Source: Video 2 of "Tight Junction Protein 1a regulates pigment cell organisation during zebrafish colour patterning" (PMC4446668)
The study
The authors study zebrafish schachbrett (sbr) mutants, which carry truncating mutations in tjp1a, and ask what this cytoplasmic junction protein does in adult colour patterning. A side experiment asks whether the related protein Tjp1b shares functions with Tjp1a in embryos.

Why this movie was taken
It belongs to a set of three: an uninjected wild-type embryo, a wild-type embryo injected with a morpholino against tjp1b (this movie), and an sbr embryo injected with the same morpholino. The methods give a dose of 3 ng. This one serves as the control for the morpholino in embryos with intact tjp1a. The embryo is 50 hours post fertilisation. The view is a single greyscale panel, apparently transmitted light, of part of the body; no fluorescent marker is mentioned. Frame interval, duration, scale and orientation are not stated, and no clock, scale bar or labels are visible in the first and last frames.

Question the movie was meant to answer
What is the state of blood flow in a wild-type embryo after tjp1b morpholino injection?

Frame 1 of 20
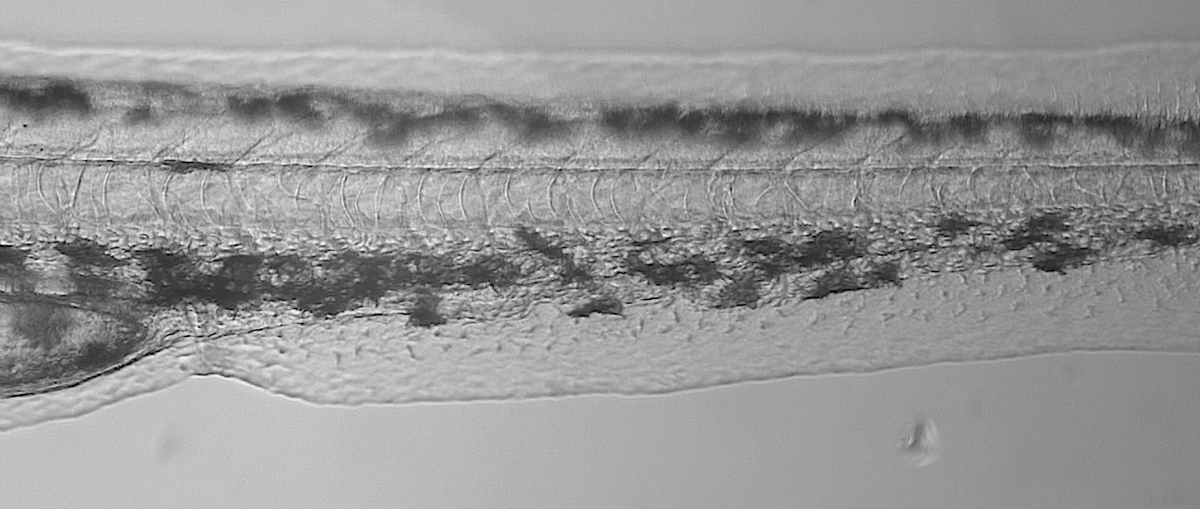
The tail of this 50-hour embryo carries a simple blood loop: the heart, out of view toward the head, drives blood down the dorsal aorta into the caudal artery beneath the notochord, and the caudal vein and its plexus return it. Red cells are normally carried in opposite directions in artery and vein, with a pulse strongest in the artery. Tjp1a and Tjp1b are scaffold proteins that link junction proteins to actin. Here the morpholino targets Tjp1b while Tjp1a remains intact, so the test is whether circulation holds up with one paralogue reduced; knockdown itself cannot be seen.

The trunk–tail anatomy looks well formed. Large vacuolated cells, their borders visible as curved lines, fill a straight notochord with the neural tube above it. Melanophores line the dorsal side and spread through the ventral tissue around the vessels, and mesenchymal cells are scattered in the ventral fin fold behind the end of the yolk extension. Granular, rounded texture below the notochord marks the vascular region and probably includes blood cells and caudal haematopoietic tissue. I see no obvious swelling or pooled blood, though pigment hides parts of the vessels. A single frame cannot show flow; that requires cells changing position between frames.

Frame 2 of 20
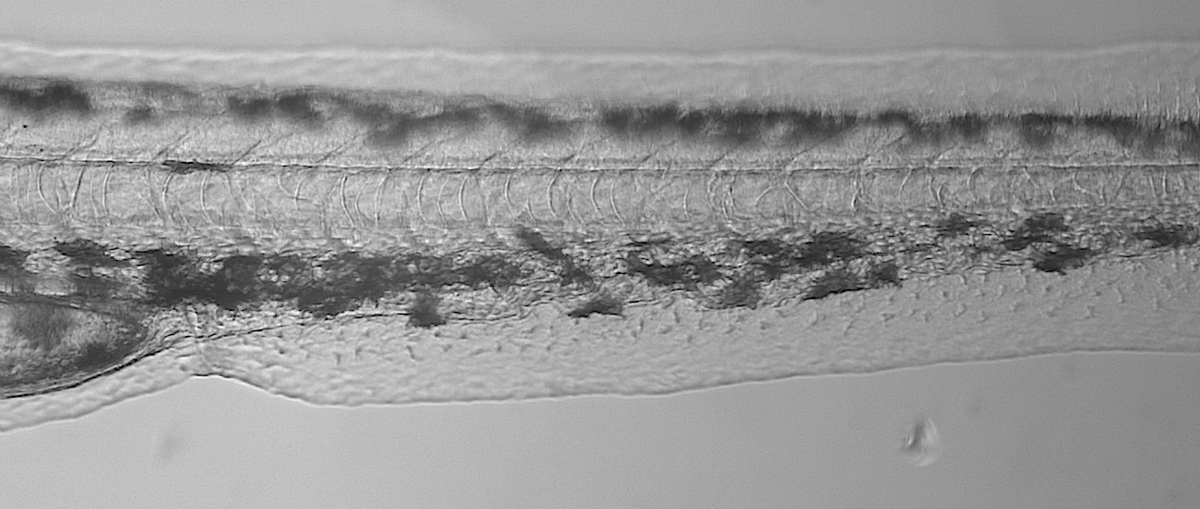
Blood is moving through the tail of this embryo. Directly under the notochord, where the dorsal aorta and caudal artery run, red cells that stood out as separate, crisp-edged ovals now appear as faint streaks drawn out along the vessel. The notochord cell borders and melanophores next to them stay sharp and in place, so neither focus nor body movement explains the change. The likely reading is that the first frame caught the arterial cells in a slow phase between heartbeats and this one caught them moving fast enough to smear during the exposure. Two frames cannot establish a rhythm.

Blood also reaches the intersegmental vessels, which cross the notochord between the muscle segments. Single red cells there move up to about one cell length, ventrally in some vessels and dorsally in at least one near the tail, so venous and arterial branches are probably both open.

More ventrally, outlines in some gaps between melanophores rearrange with less smearing, as expected of venous blood, while other clusters hold their places. Flow here suggests that reducing Tjp1b, if the knockdown worked, does not stop circulation while Tjp1a is intact.

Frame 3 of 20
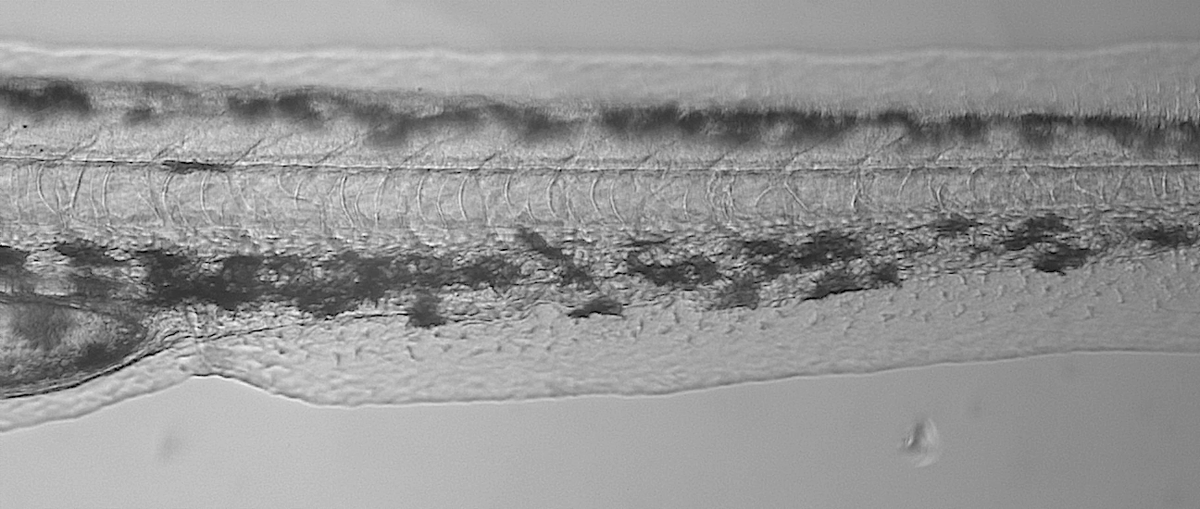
The arterial red cells have probably slowed again after the fast phase. Beneath the notochord, the faint long streaks of the previous frame have given way to shorter, better-defined, dark-edged cell shapes, while the notochord cell borders and melanophores stay fixed. Sharp, then smeared, then sharper again is what a beating heart would produce: ejection drives cells fast enough to blur within one exposure, and they slow as arterial pressure falls. This strengthens the pulsatile reading, but the unstated frame interval rules out a heart rate.

In the dorsally flowing intersegmental vessel near the tail, the single red cell advances about twice as far as in the previous step, probably because the same pulse has reached this arterial branch. Below the melanophores, the venous texture has also changed, while clustered round cells in some pigment gaps keep their places; these are probably resident tissue or haematopoietic cells. Arterial cells in the main vessel cannot be matched across this fast phase. Circulation therefore continues in this injected embryo with intact tjp1a, in branches as well as the main vessels.

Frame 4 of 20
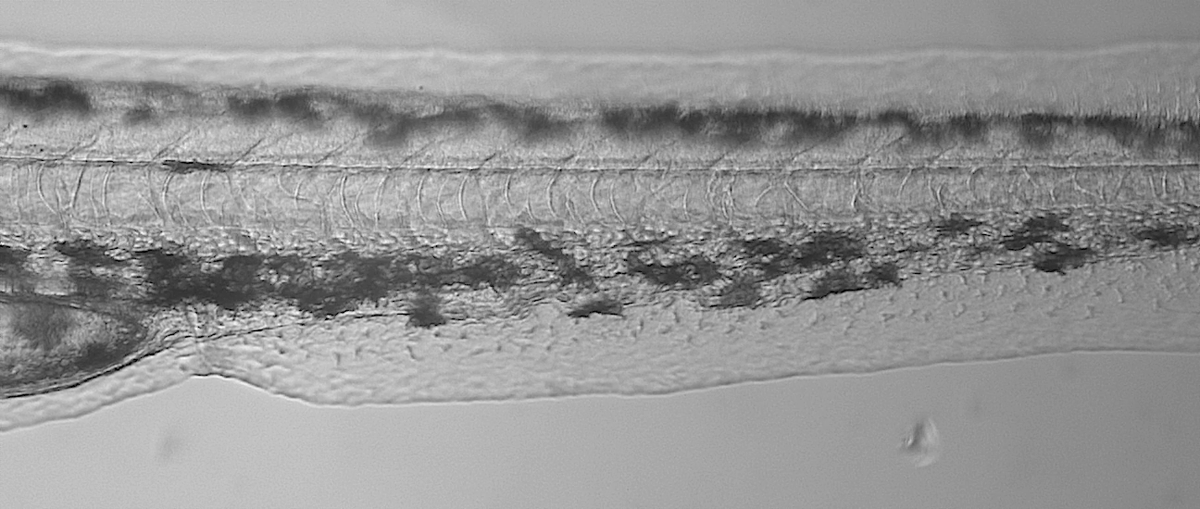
The arterial red cells are now probably in the slow part of the heart cycle. Directly beneath the notochord, the short, partly drawn-out shapes of the previous frame have become rounder, separately outlined cells packed along the vessel, much as in the first frame. Notochord cell borders and melanophores stay equally sharp in both frames, so the gain in definition belongs to the blood. Crisp, smeared, intermediate and crisp again fits one pulse decaying toward diastole, although a missed beat cannot be excluded from these frames alone.

In the intersegmental vessels, single red cells keep travelling: the dorsally moving cell near the tail takes a shorter step than before, as expected if its arterial supply is slackening, while a cell in a more anterior branch moves ventrally. In the venous region below the melanophores, fine outlines have rearranged again, so venous blood keeps draining as arterial flow slackens. The round cells in the melanophore gaps again hold their places, supporting a resident identity. Nothing here suggests stalled or pooled blood.

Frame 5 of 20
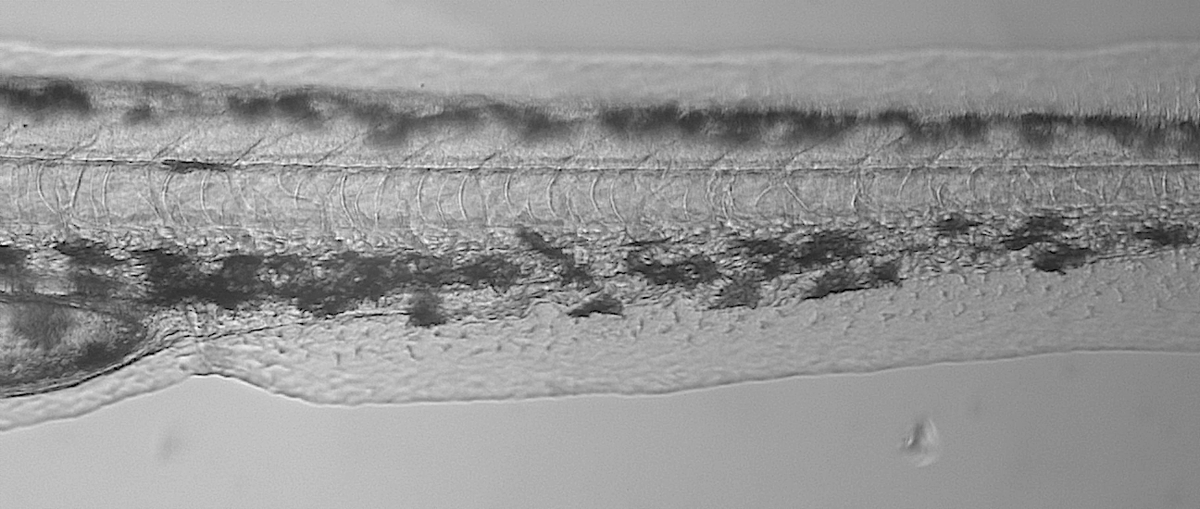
The arterial blood is still in its slow phase, but it has not stopped, and its direction can now be read. Beneath the notochord the red cells remain separate and crisply outlined, and their pattern can be matched between the two frames: it has shifted about two cell lengths away from the yolk, toward the tail, while the notochord cell borders and melanophores stay put. This is the direction expected of the dorsal aorta and caudal artery. Elastic recoil of the aorta could keep blood gliding forward between beats. An unseen beat is unlikely in this step, because a surge would have carried the cells too far to match.

Along the ventral edge of the melanophores, just behind the yolk extension, the venous pattern shifts by a similar distance in the opposite direction, toward the head, although this match is weaker. Single red cells in the intersegmental vessels continue dorsally in one branch and ventrally in others. The clustered round cells in the pigment gaps stay in place. The whole loop therefore carries blood in this injected embryo with intact tjp1a, with no visible pooling.

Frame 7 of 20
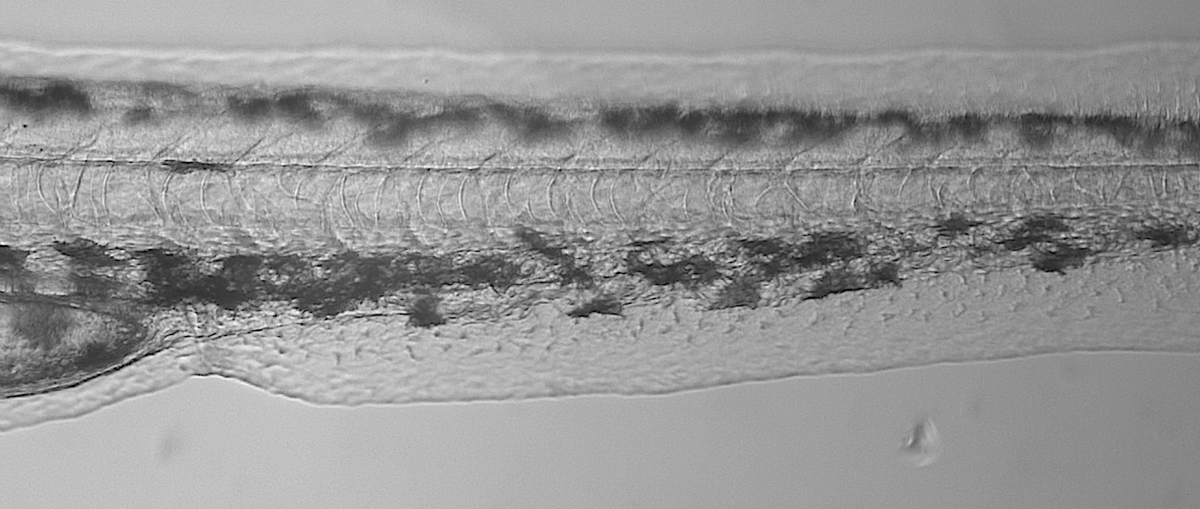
The arterial blood has probably entered another fast phase. Beneath the notochord, the separate red-cell outlines soften first, still moving toward the tail by about two cell lengths, and then give way to fainter, lengthwise streaks, while the notochord cell borders and adjacent melanophores stay sharp. Blur confined to the vessel again points to cells travelling far within one exposure, as expected when a ventricular beat pushes blood down the aorta. This is the second smeared episode after a run of clearer cells, so the pulsatile reading now rests on a recurrence.

In the vein just behind the yolk extension, the cell pattern can be matched across both steps and moves toward the head by about one and a half cell lengths each time. Venous return thus keeps nearly the same pace while the artery surges, as expected of damped flow on the far side of the small vessels. In an anterior intersegmental vessel, a red cell also descends in short, even steps. With tjp1a intact, the injected embryo renews its arterial flow and returns it through the vein.

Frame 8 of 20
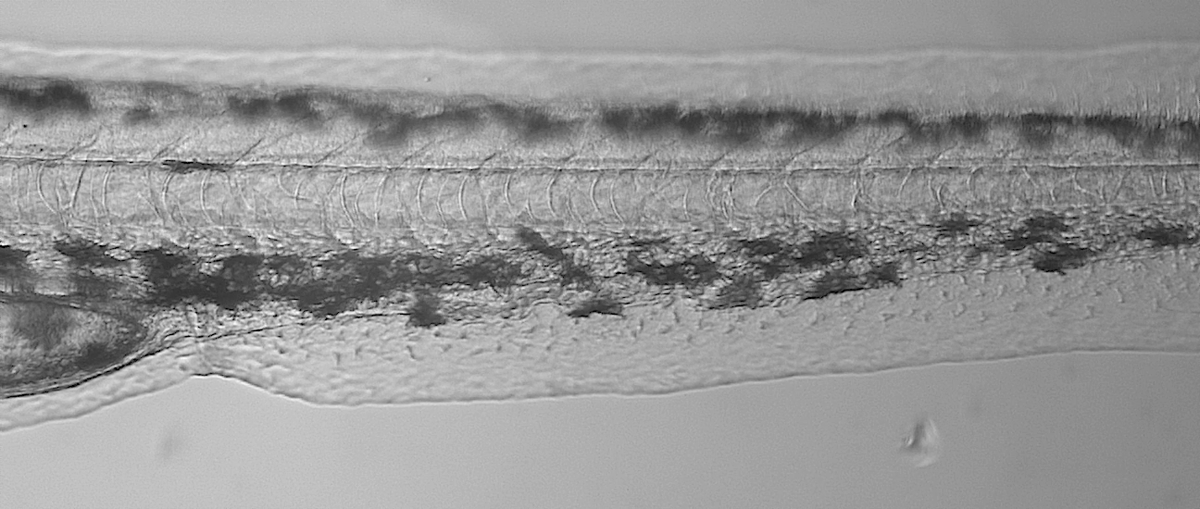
The arterial red cells have probably begun to slow after the fast phase. Under the notochord, the faint long streaks have given way to shorter, darker-edged shapes that are still stretched along the vessel and not yet the separate ovals seen at the slowest moments. The notochord cell borders and melanophores are unchanged, so the gain in definition again belongs to the blood. The same smeared-to-intermediate step followed the first fast episode, which fits repeated ejection and run-off.

The intersegmental vessels respond to this beat unequally. In a branch behind the yolk extension, a pair of red cells moves dorsally by about two cell lengths, whereas in an anterior branch a cell moves ventrally by less than one. The first is probably an arterial branch fed directly by the aorta and the second a venous one, where the pulse has been damped. Below the melanophores, venous outlines rearrange without a clear change in how drawn out they look. Some round cells within the pigment gaps hold their places, again suggesting resident cells. Circulation persists without visible pooling.

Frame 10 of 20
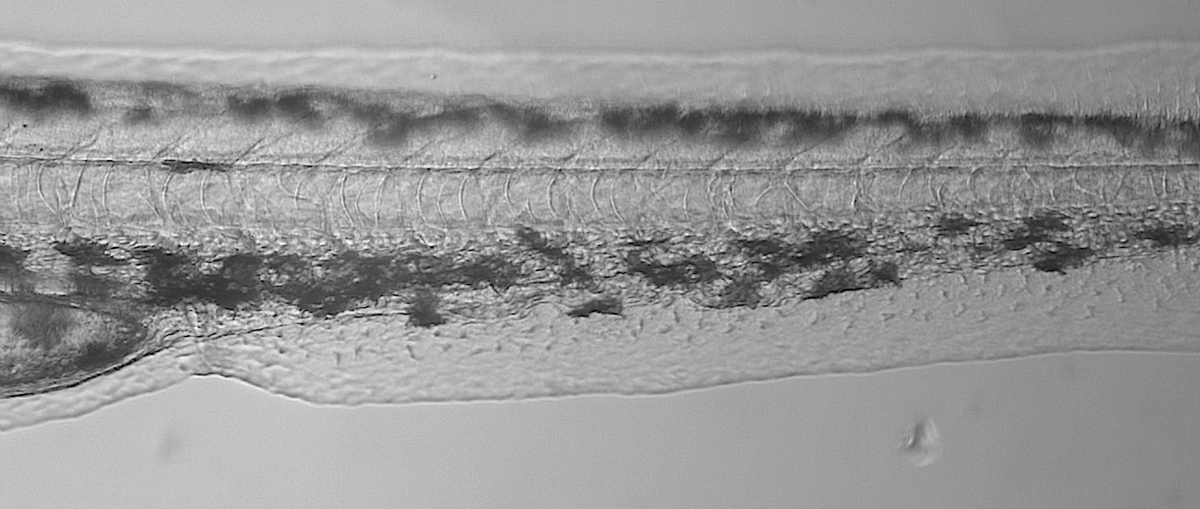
The arterial red cells have settled back into the slow part of the heart cycle. Beneath the notochord, the short, stretched shapes seen during run-off have become separate, crisply edged ovals packed along the vessel. Their pattern moves toward the tail by about two cell lengths in the first step and about one and a half in the second, while notochord cell borders and melanophores hold still. The blood is therefore still decelerating as aortic pressure falls, rather than stopping. Such a smooth slowing also argues that these frames belong to one beat. The sequence of smear, intermediate and crisp but shifting cells matches the one after the first fast episode, with the smears about five frames apart, which favours a regular heartbeat. Without a frame interval no rate in beats per minute follows.

Red cells keep descending in the anterior intersegmental vessels by about one cell length per step, and one starts to climb a neighbouring branch farther back. The venous outlines between and below the melanophores are replaced again, so return continues. With tjp1a intact, the injected embryo shows no pooling.

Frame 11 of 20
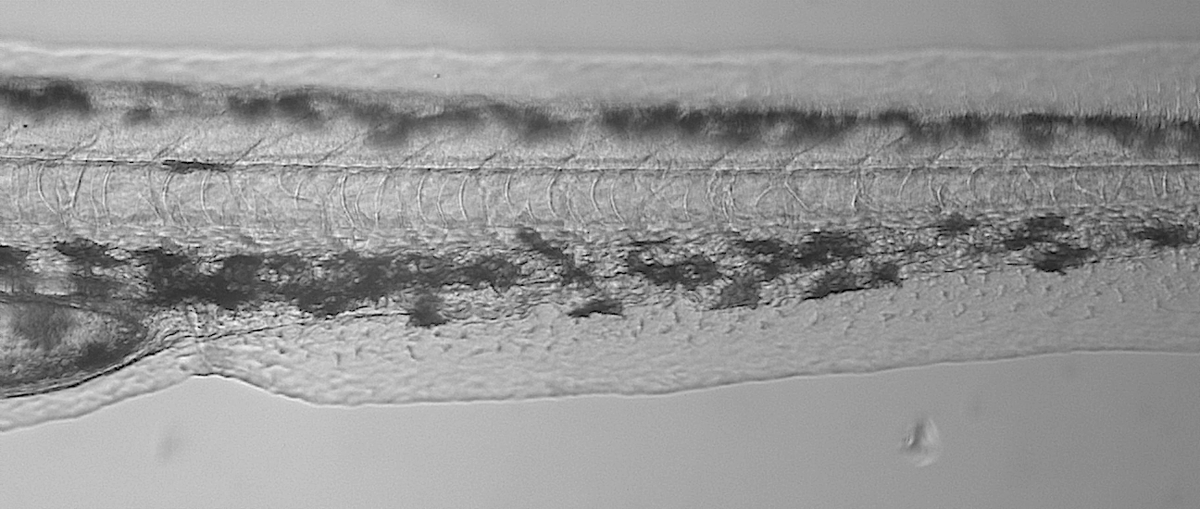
The heart has probably delivered another beat to the tail. Directly beneath the notochord, the separate, crisp red-cell ovals have become faint streaks drawn out along the vessel, while the notochord cell borders, melanophores and yolk-extension tip stay sharp. The change from slow to fast fits within one frame step here, although the second episode passed through a softened frame. Slowing has taken longer each time, at least two steps. That asymmetry fits quick ventricular ejection followed by gradual run-off in an elastic aorta.

This is the third fast episode, four to five frames after the second, much as the second followed the first, so the heartbeat looks regular.

A red cell climbing an intersegmental vessel speeds up with this beat, while cells descending in an anterior branch keep nearly their previous pace. The first vessel is therefore probably arterial and the second venous. In the pigment gaps, some venous outlines have been rearranged but remain easier to distinguish than the arterial cells, while some round clusters keep their places. The injected embryo, with intact tjp1a, thus keeps up pulsatile arterial flow without visible pooling.

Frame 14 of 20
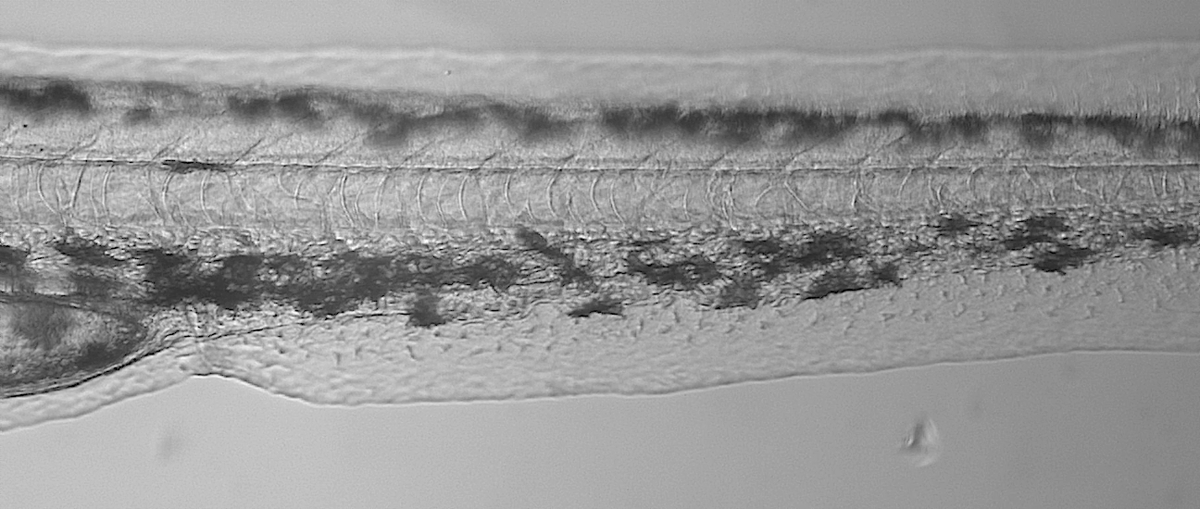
The arterial blood has run down from its fast phase into a slow glide for a third time. Beneath the notochord, the red cells pass from faint streaks to short, dark-edged, partly stretched shapes, then to crisp, crowded outlines. As they sharpen, their pattern moves toward the tail by about three cell lengths and then about two, while the notochord cell borders and melanophores stay fixed. This repeats the order seen after both earlier fast episodes and shows the deceleration directly, as quick ejection and slower run-off would produce.

One red cell in an intersegmental vessel records the same beat: it climbs by more than two cell lengths, then a little over one, then half. Its slowing in step with the aorta marks this vessel as a probable arterial branch. Cells in an anterior branch keep descending, with smaller changes of pace.

Above the end of the yolk extension, where the main vein probably runs, the texture changes from rounder outlines to finer lengthwise streaks. A similar change accompanied the first arterial surge, so it does not time a venous pulse. With tjp1a intact, blood keeps moving between beats, without visible pooling.

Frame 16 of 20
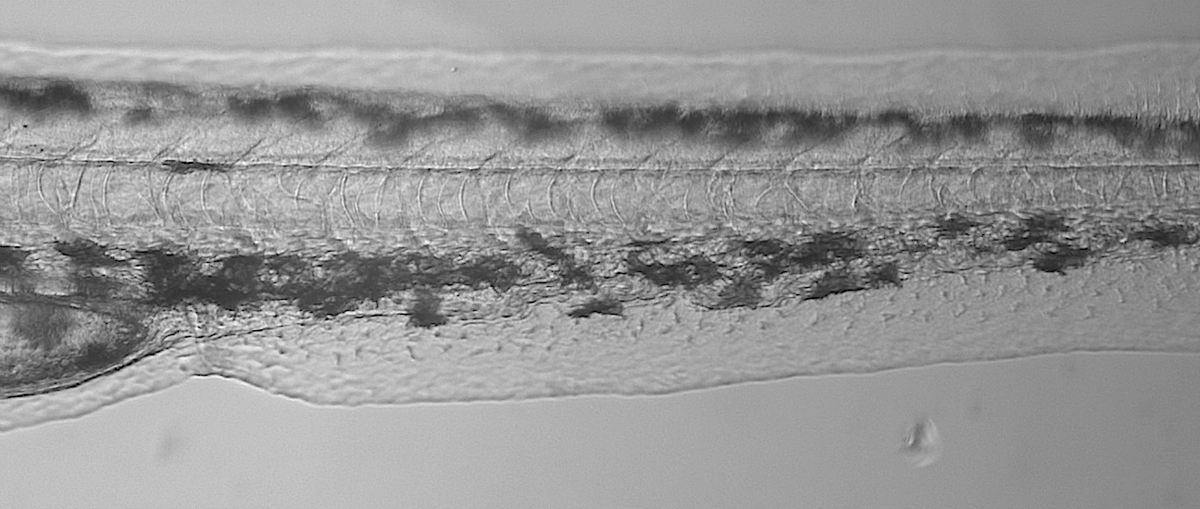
The heart has probably sent a fourth pulse of blood into the tail. Beneath the notochord, the crowded red-cell outlines first shift toward the tail by about one and a half cell lengths, softening as they go, and then become faint lengthwise streaks, while the notochord cell borders and melanophores stay sharp. The arterial cells thus pass from a slow glide to travelling far within one exposure. This fast phase comes about five frames after the last, close to the earlier spacing, which favours a regular heartbeat.

In the intersegmental vessel near the tail, a red cell waiting at the arterial end is carried dorsally by nearly two cell lengths as the aorta surges. In an anterior branch, a cell descends by less than one. In the vein just behind the yolk extension, the cells move toward the head by about one and a half cell lengths during the arterial smear, so venous return shows no matching surge. Some round cells in the pigment gaps remain in place, again suggesting resident tissue. With tjp1a intact, the injected embryo keeps circulating blood, without visible pooling.

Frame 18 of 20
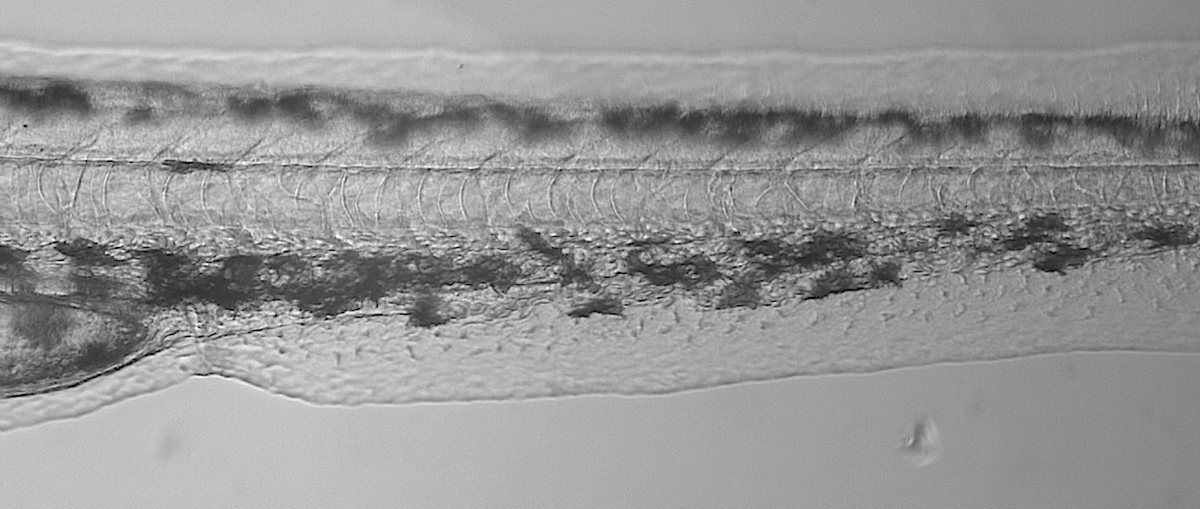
The arterial blood is slowing again after the fourth pulse, probably as aortic pressure falls between ventricular beats. Directly beneath the notochord, the red cells go from faint lengthwise streaks to short, dark-edged, still partly stretched shapes, then to separate, crowded outlines that have moved two to three cell lengths toward the tail. The notochord cell borders and melanophores stay fixed. Slowing through an intermediate step has now followed all four fast phases, so quick ejection and gradual run-off describe this artery well.

The dorsally moving red cell in the intersegmental vessel near the tail slows with the aorta, its second step about half its first. In a branch behind the yolk extension, a descending cell instead covers about one cell length in each step. The two fit an arterial and a venous branch. The venous outlines along and between the pigment patches also rearrange, as expected of continuing drainage, and some round clusters in the pigment gaps hold their places, as resident cells would.

With tjp1a intact, the injected embryo keeps circulating blood without visible pooling.

